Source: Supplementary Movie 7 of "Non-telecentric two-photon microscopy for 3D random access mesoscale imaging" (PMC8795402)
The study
The authors modify a two-photon microscope so that a diverging laser beam enters the objective, enlarging the field of view. An electrically tunable lens shifts the focus quickly during a scan, so the imaged plane can be curved ("half-pipe") instead of flat. They test it in zebrafish, mice and fruit flies.

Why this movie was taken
It demonstrates multiplane imaging with differently bent planes in a live larval zebrafish, mounted in agarose. Neurons express the calcium sensor GCaMP6f (HuC:GCaMP6f in the related figure; grey, brighter when calcium rises). The legend lists three z-curvatures: none (top), positive (middle) and negative (bottom). The frames show three views side by side, taken here to be those three planes of one fish; which view has which curvature is not labelled. nTC1 configuration, 1.2 mm field of view, 512 x 1,024 pixels, 1 Hz per plane. The sequence is looped 3 times. No clock or scale bar; whether a light stimulus was given is not stated in the legend.

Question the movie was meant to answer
What does each plane shape capture of the brain, and does the fluorescence in each view change over time?

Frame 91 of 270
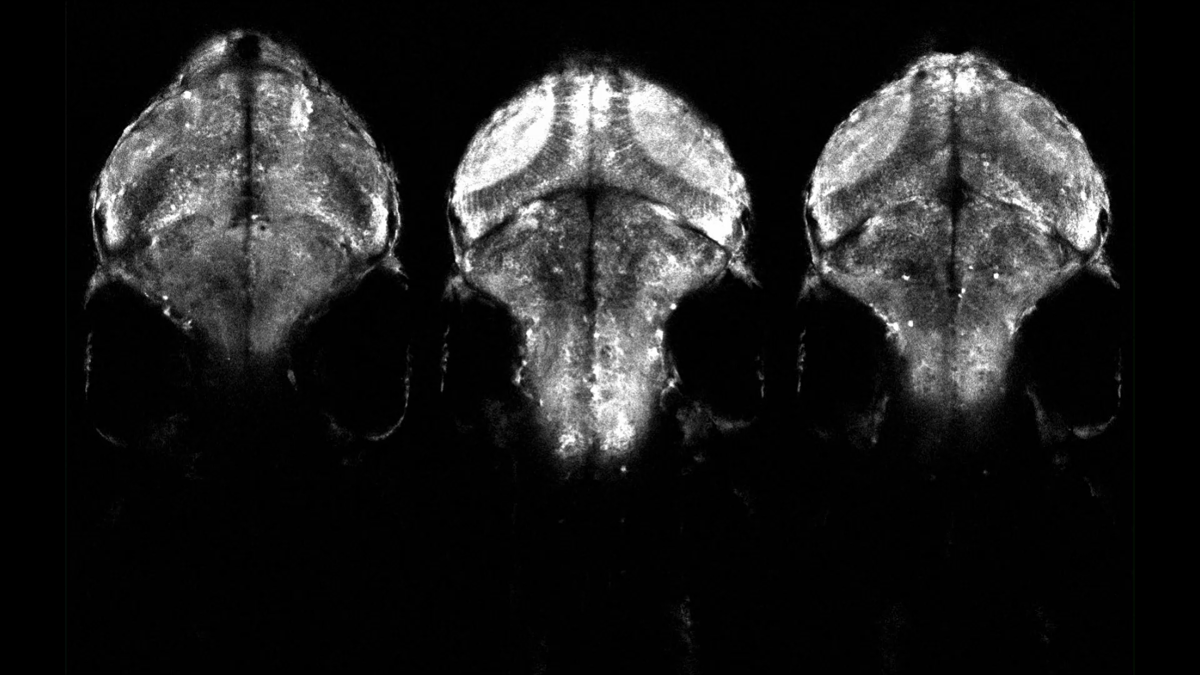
This is the brain of a live larval zebrafish, whose neurons express GCaMP6f. When a neuron fires, calcium enters and the sensor brightens, then decays over roughly a second, so scanning at 1 Hz per plane follows slow or repeated activity rather than single spikes. If the three planes take turns, each is revisited only about every three seconds. The experiment asks which neurons each plane shape reaches and whether their calcium changes.

The anatomy reads best with the head upward. The paired optic tecta form the dome. In the middle view, their bright lateral lobes are neuropil, where retinal axons meet tectal dendrites, while the darker, radially striped band beside the midline and along the rear edge is the periventricular cell-body layer. Behind the dark arc lie the cerebellum and hindbrain, narrowing between dark ovals that are probably the otic vesicles.

The movie's opening text lists a plane curved downwards along the bottom of the brain, one curved upwards to follow the tectum, and a flat one. Read from left to right, the upward-curved middle plane follows the hindbrain furthest toward the spinal cord, the downward-curved left plane loses it early and crosses deeper midbrain, and the flat right plane is intermediate.

The tissue looks intact, with scattered bright spots and brighter neuropil on one side of the middle view's tectum. Sensor expression, tissue density or a tilted plane could produce these differences, so one frame cannot establish activity. This frame starts the first of three identical passes.

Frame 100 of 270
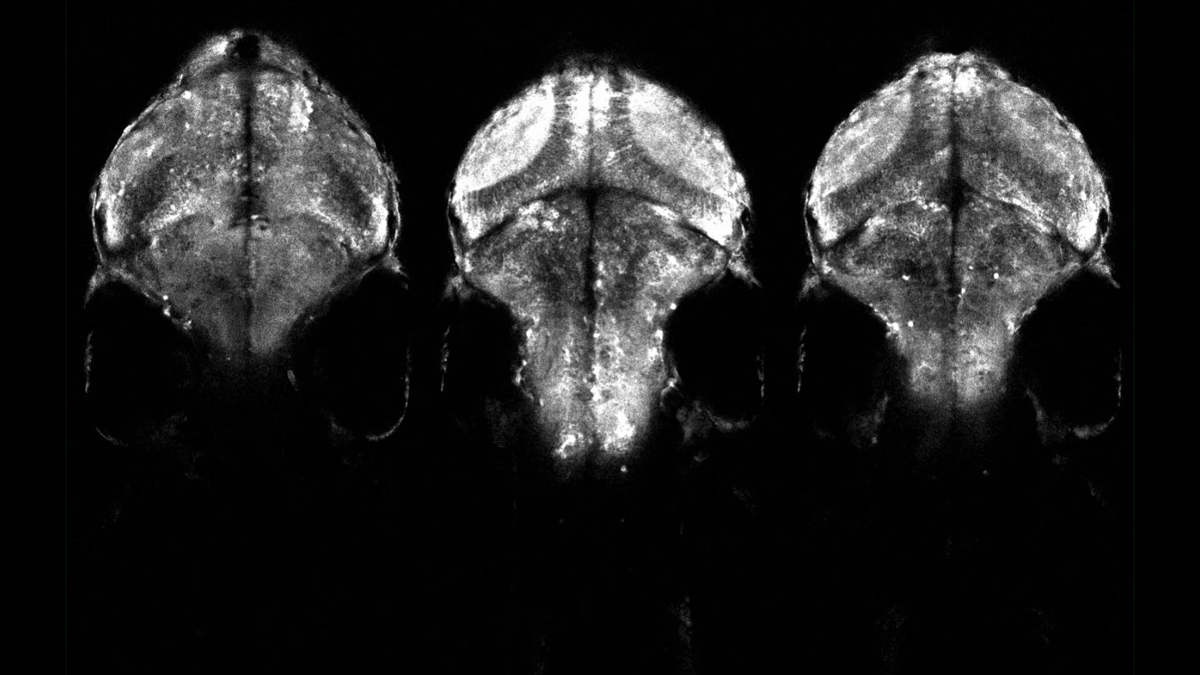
A group of neurons in the front of the cerebellum, on one side of the midline just behind the tectal boundary, has probably become more active. In the middle view its round cell bodies are faint at first, brighter by frame 97 and clearest now, the brightest one having about doubled. The matching side of the right view also gains bright spots and fine strands near the midline, while the opposite cerebellar half dims slightly. A one-sided rise with stable brain outlines fits calcium entering a local population better than a change in laser power or a whole-brain shift.

The rise builds over two scan cycles, so these cells are probably firing repeatedly. In other larval zebrafish, Purkinje and granule cells change their activity with swimming, and Purkinje cells also with eye movements and visual motion (PMC6374073), but the trigger and cell type are unknown here.

A second population joins: single cells beside the midline behind the cerebellum, on the opposite side, brighten by as much as four fifths over the same cycles. Patchy change at the rear end of the hindbrain is weaker evidence. The right view's tectal neuropil gains a few percent in both lobes, while the left view, a deeper plane, shows no comparable cerebellar event.

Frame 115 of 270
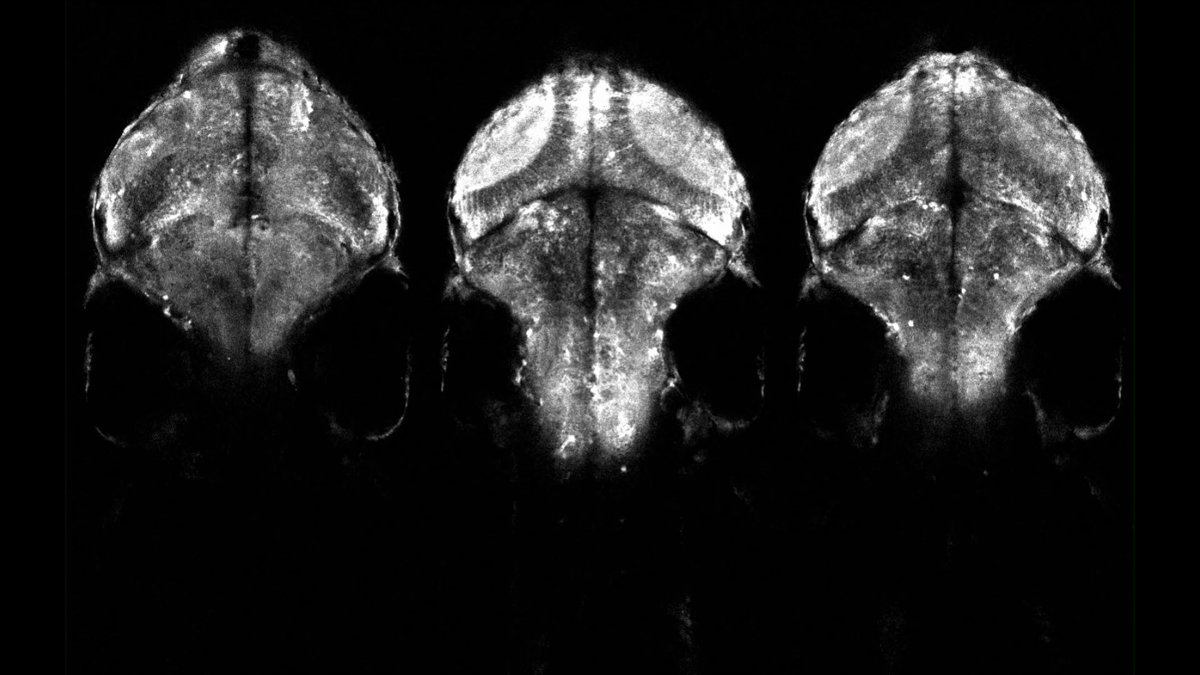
The cerebellar group stays active rather than quieting. In the middle view its brightest cell bodies hold their raised signal through every scan of this interval, and the right view's strands behind the tectal boundary stay bright too. Calcium held up for this long, well beyond GCaMP6f's own decay, implies continued firing.

The tectal neuropil is active meanwhile. In the right view both lobes keep a raised signal near their front outer edge until about frame 112 and then begin to fall. In the left view a compact neuropil spot on the cluster's side gains about a sixth by frame 106 and holds, and in the middle view the lobe on that side flickers up at about 109. No stimulus is documented, so retinal input and spontaneous activity are both possible.

In the last scan, at 115, the right view's hindbrain suddenly brightens by about a sixth on the side opposite the cluster, from the outer cerebellar margin toward the rear, with a short streak at the cerebellum's front edge. The other side does not rise. The diffuse signal fits neuropil or fibre tracts. The brain is also displaced very slightly in this one scan and this one plane, so a motor attempt may accompany the burst. Bright cells at the rear of the middle view's hindbrain decline gradually over the interval.

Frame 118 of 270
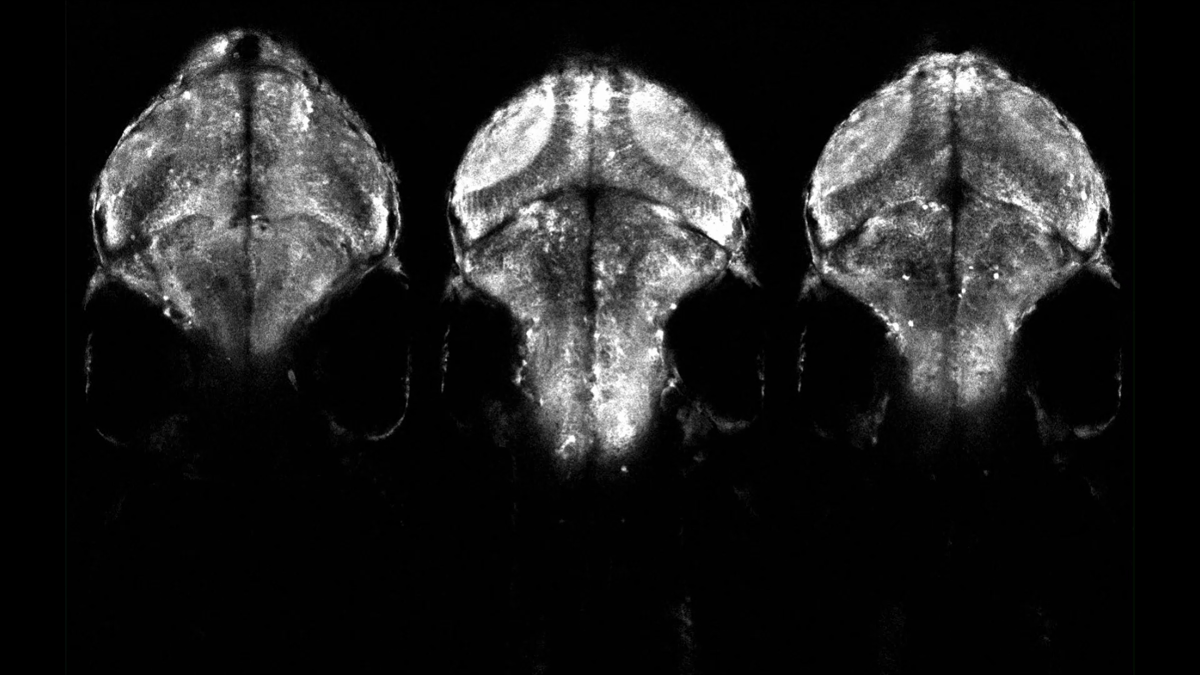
The hindbrain burst is now visible on both sides of the brain, and it reaches the left view's deep plane, which had shown none of it. There, the tissue along both lateral margins behind the tectal boundary brightens by about a third into elongated bands, and a rounder patch appears at the outer edge, on the cerebellar cluster's side only. These bands look diffuse, as expected if calcium rises across many processes in neuropil, but single cells cannot be separated.

In the middle view, the lateral hindbrain rises on both sides, slightly more on the cluster's side, while the rear hindbrain brightens most on the side where the right view had lit up. The right view's own one-sided glow weakens as its other lateral margin gains a little. The planes are probably scanned in turn, left, middle, right, so the right view's earlier glow and this signal would be consecutive samples of one burst rather than separate events.

The tectal neuropil stays steady, which argues against a laser change. The left view's brain is displaced slightly during this scan alone, as the right view's was when the burst began. Brief displacement together with hindbrain activity fits a motor attempt moving the head, though no behaviour is recorded here.

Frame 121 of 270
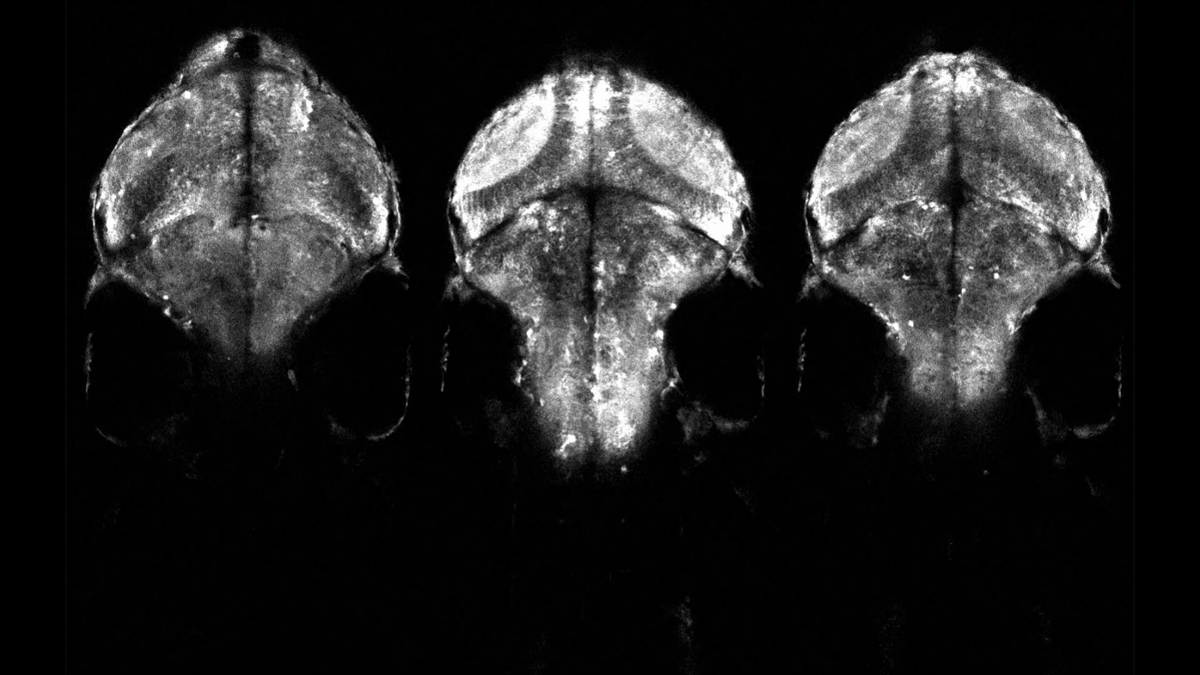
The hindbrain burst is ending. In the left view, the elongated bands along both lateral margins fade back into the surrounding tissue by the next scan, keeping about an eighth of their rise, and the rounder patch at the outer edge sinks with them. Three video frames hold one scan cycle, so this is a single time step, about three seconds if the planes take turns. That fits a brief bout of firing followed by calcium clearance and GCaMP6f decay.

In the middle view, the rear hindbrain loses much of its haze, especially on the side that was brightest, leaving individual bright spots easier to see. The near-simultaneous fall on both sides suggests a shared drive that stopped, perhaps a motor attempt, though no behaviour is recorded. The brain outlines also return to their previous position.

The cerebellar group is almost as bright as before the burst, and cells beside the midline on the opposite side are now at their brightest, so these two populations outlast it. The small dark round gap beside the midline and the bright specks along the hindbrain edge stay recognizable, so a calcium transient is likelier than a lasting depth shift. The right view's hindbrain dims only slightly.

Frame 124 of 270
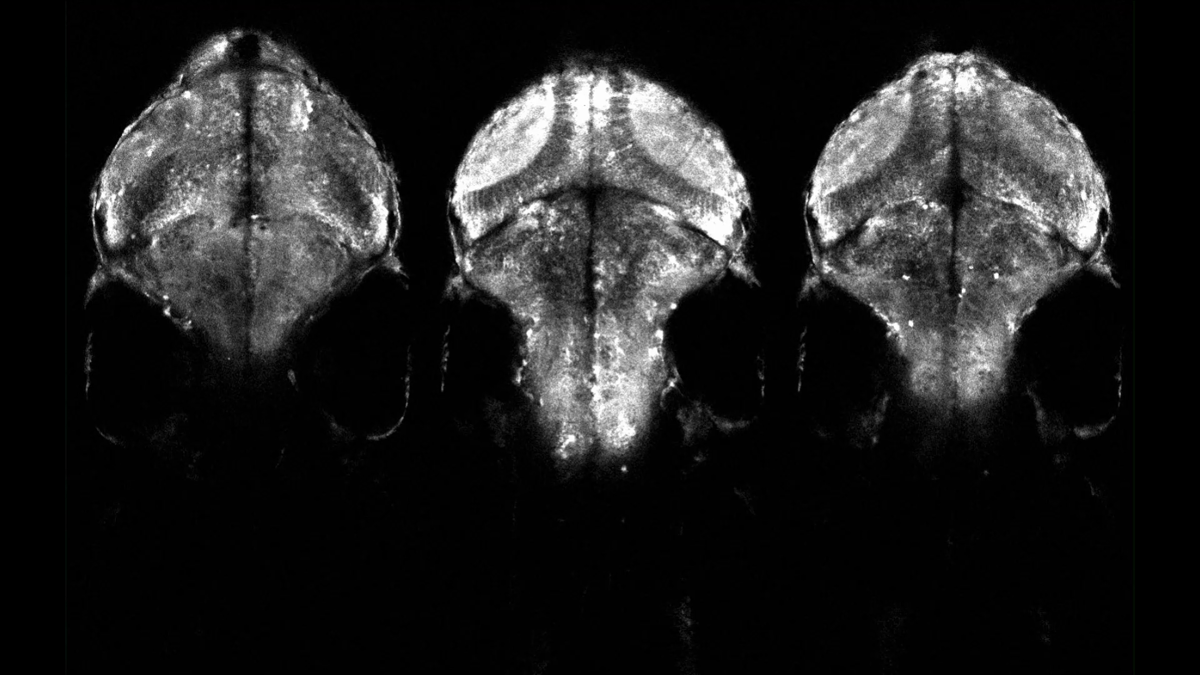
The cerebellar group is quieting, its first clear decline since it became active. In the middle view its cell bodies dim and lose contrast, the brightest by about a tenth within one scan, and in the right view the matching spots and strands fall as well. The drop in two planes together makes a focus change in one of them an unlikely cause. Cells beside the midline on the opposite side also dim from their peak. These populations stayed bright through the hindbrain burst and are declining after it, so they may share an input, but the movie does not show one.

The tectum does not join in. In the middle view the brighter neuropil lobe is unchanged within the scan-to-scan variation, and the opposite lobe dims slightly, while the right view's neuropil falls a little on both sides. Some of the brighter lobe is saturated, so a very small rise there could be missed.

The hindbrain is close to baseline. In the left view the lateral bands do not return, and a bright patch in the midbrain fades a little. Brain outlines hold still, with no sign of the displacement seen during the burst.

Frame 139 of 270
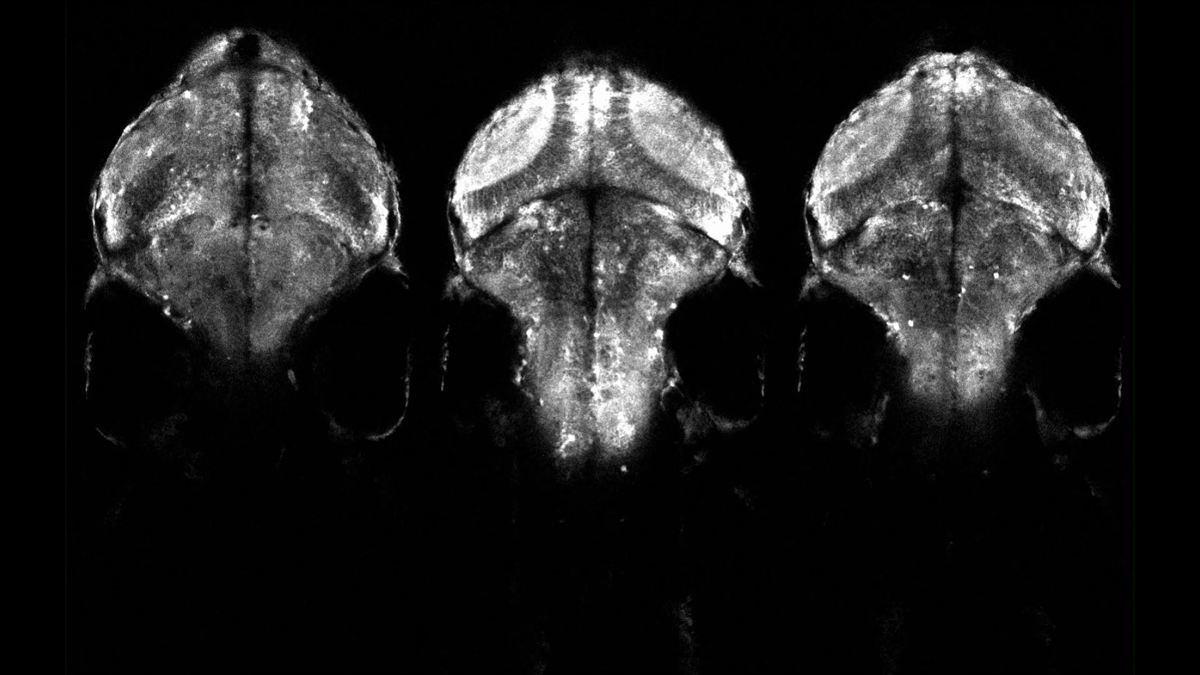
The brain is mostly back to a quiet baseline, with the cerebellar group recovering weakly. In the middle view its brightest cell body dims further at first, regains about a quarter by frames 133 to 136 and stays fairly bright, while the opposite half shows no matching cluster. In the right view the matching spots and strands recover earlier, by about 127 to 130, and then fade. The return of the same cells suggests recurring bouts, although the gain is small and a slight focus change could add to it.

The lateral hindbrain also shows a small event of its own. At frame 127 in the middle view, a patch on each side, next to the outer cerebellum, brightens by about a tenth for a single scan. It resembles the earlier burst in place and symmetry but is much weaker, and the brain is not displaced, so any drive was probably too weak to move the animal or was not motor.

The tectal neuropil drifts down a few percent in both lobes and in all three planes, while medial hindbrain tissue of similar brightness stays level. Uniform bleaching would dim both, so this is probably slowly falling activity. The left view's hindbrain bands do not return.

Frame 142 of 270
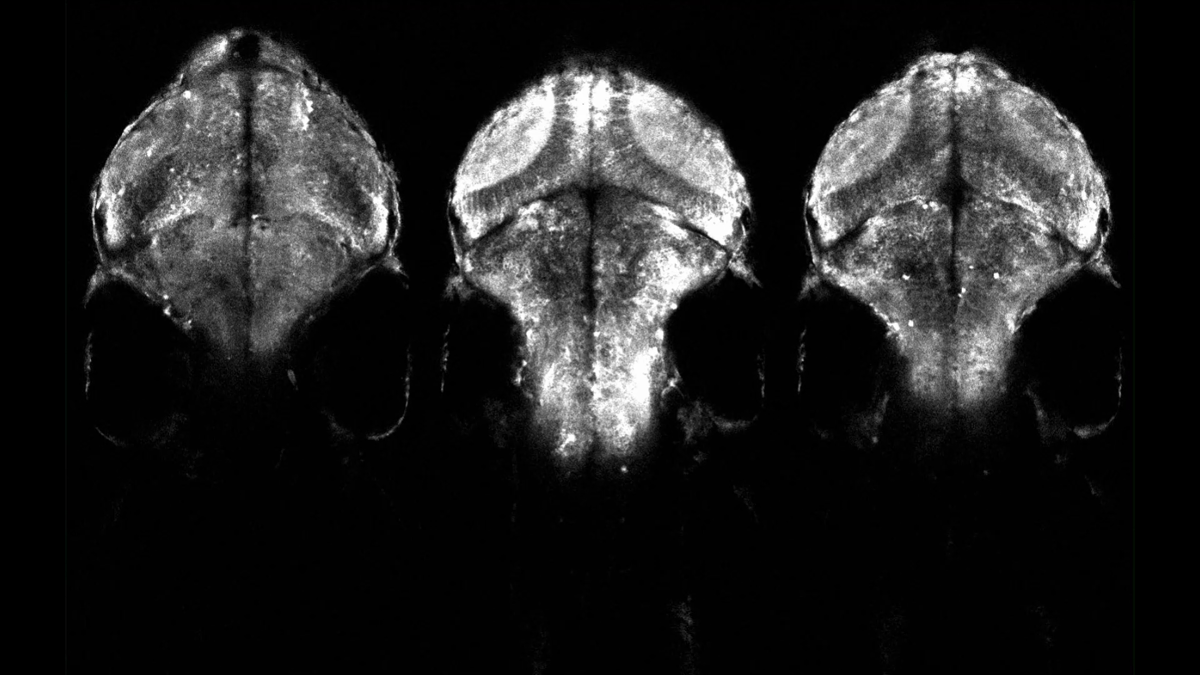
A second, stronger hindbrain burst is under way, so the lull did not last. In the middle view, the lateral hindbrain on the side opposite the cerebellar cluster brightens within one scan into a broad longitudinal band, and a narrower streak appears on the other side. The outer cerebellum and adjoining hindbrain on the dominant side light up too, with a second short streak along the cerebellum's front edge, while the cerebellar cluster barely changes. The diffuse band fits calcium in neuropil or fibre tracts rather than separate cell bodies.

The right view shows the burst on both sides but with the opposite bias: the outer cerebellum and lateral hindbrain rise by more than a fifth on the cluster's side and by about half as much on the other. If the planes are scanned in turn, middle before right, the stronger side may have switched between them, or the two planes simply cut different parts of the active tissue. The left view shows no bands, perhaps because it was scanned just before the burst.

In the middle view the brain is displaced slightly in this scan only, as it was in other planes during the first burst. Hindbrain and cerebellar activity together with a brief displacement fits a motor attempt, though no tail or eye movement is recorded. Steady tectal neuropil argues against a laser change.

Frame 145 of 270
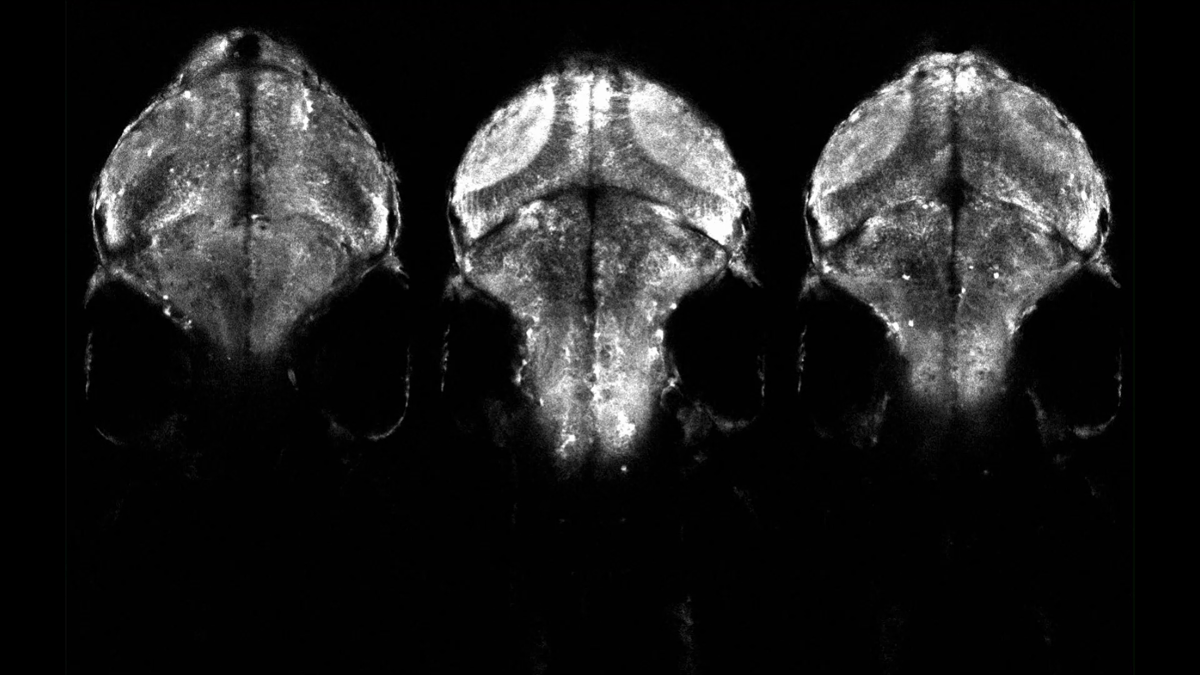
The second hindbrain burst is already ending, one scan after its peak. In the middle view, the broad lateral band beside the otic vesicle loses most of its signal, and the streak on the opposite side goes with it. The outer cerebellum dims over the same interval and its front-edge streak weakens, so both regions probably lost a shared drive, after which calcium was cleared and GCaMP6f decayed. The first burst ended at a similar pace, within one scan cycle, which supports brief recruitment, perhaps with motor attempts that are not recorded here.

The right view's strong glow in the outer cerebellum and lateral hindbrain also collapses on both sides. In the left view, by contrast, the lateral margins and the outer-edge patch that lit up in the first burst rise faintly, by less than a tenth for the bands. This plane showed nothing one scan earlier, so it probably catches the tail of the same burst.

The brain returns to its place after the slight displacement in the middle view. The compact cells at the rear of the hindbrain regain the brightness they had before the burst, so they need not be newly active. The original cerebellar cluster stays recognizable, and the tectal neuropil holds steady.

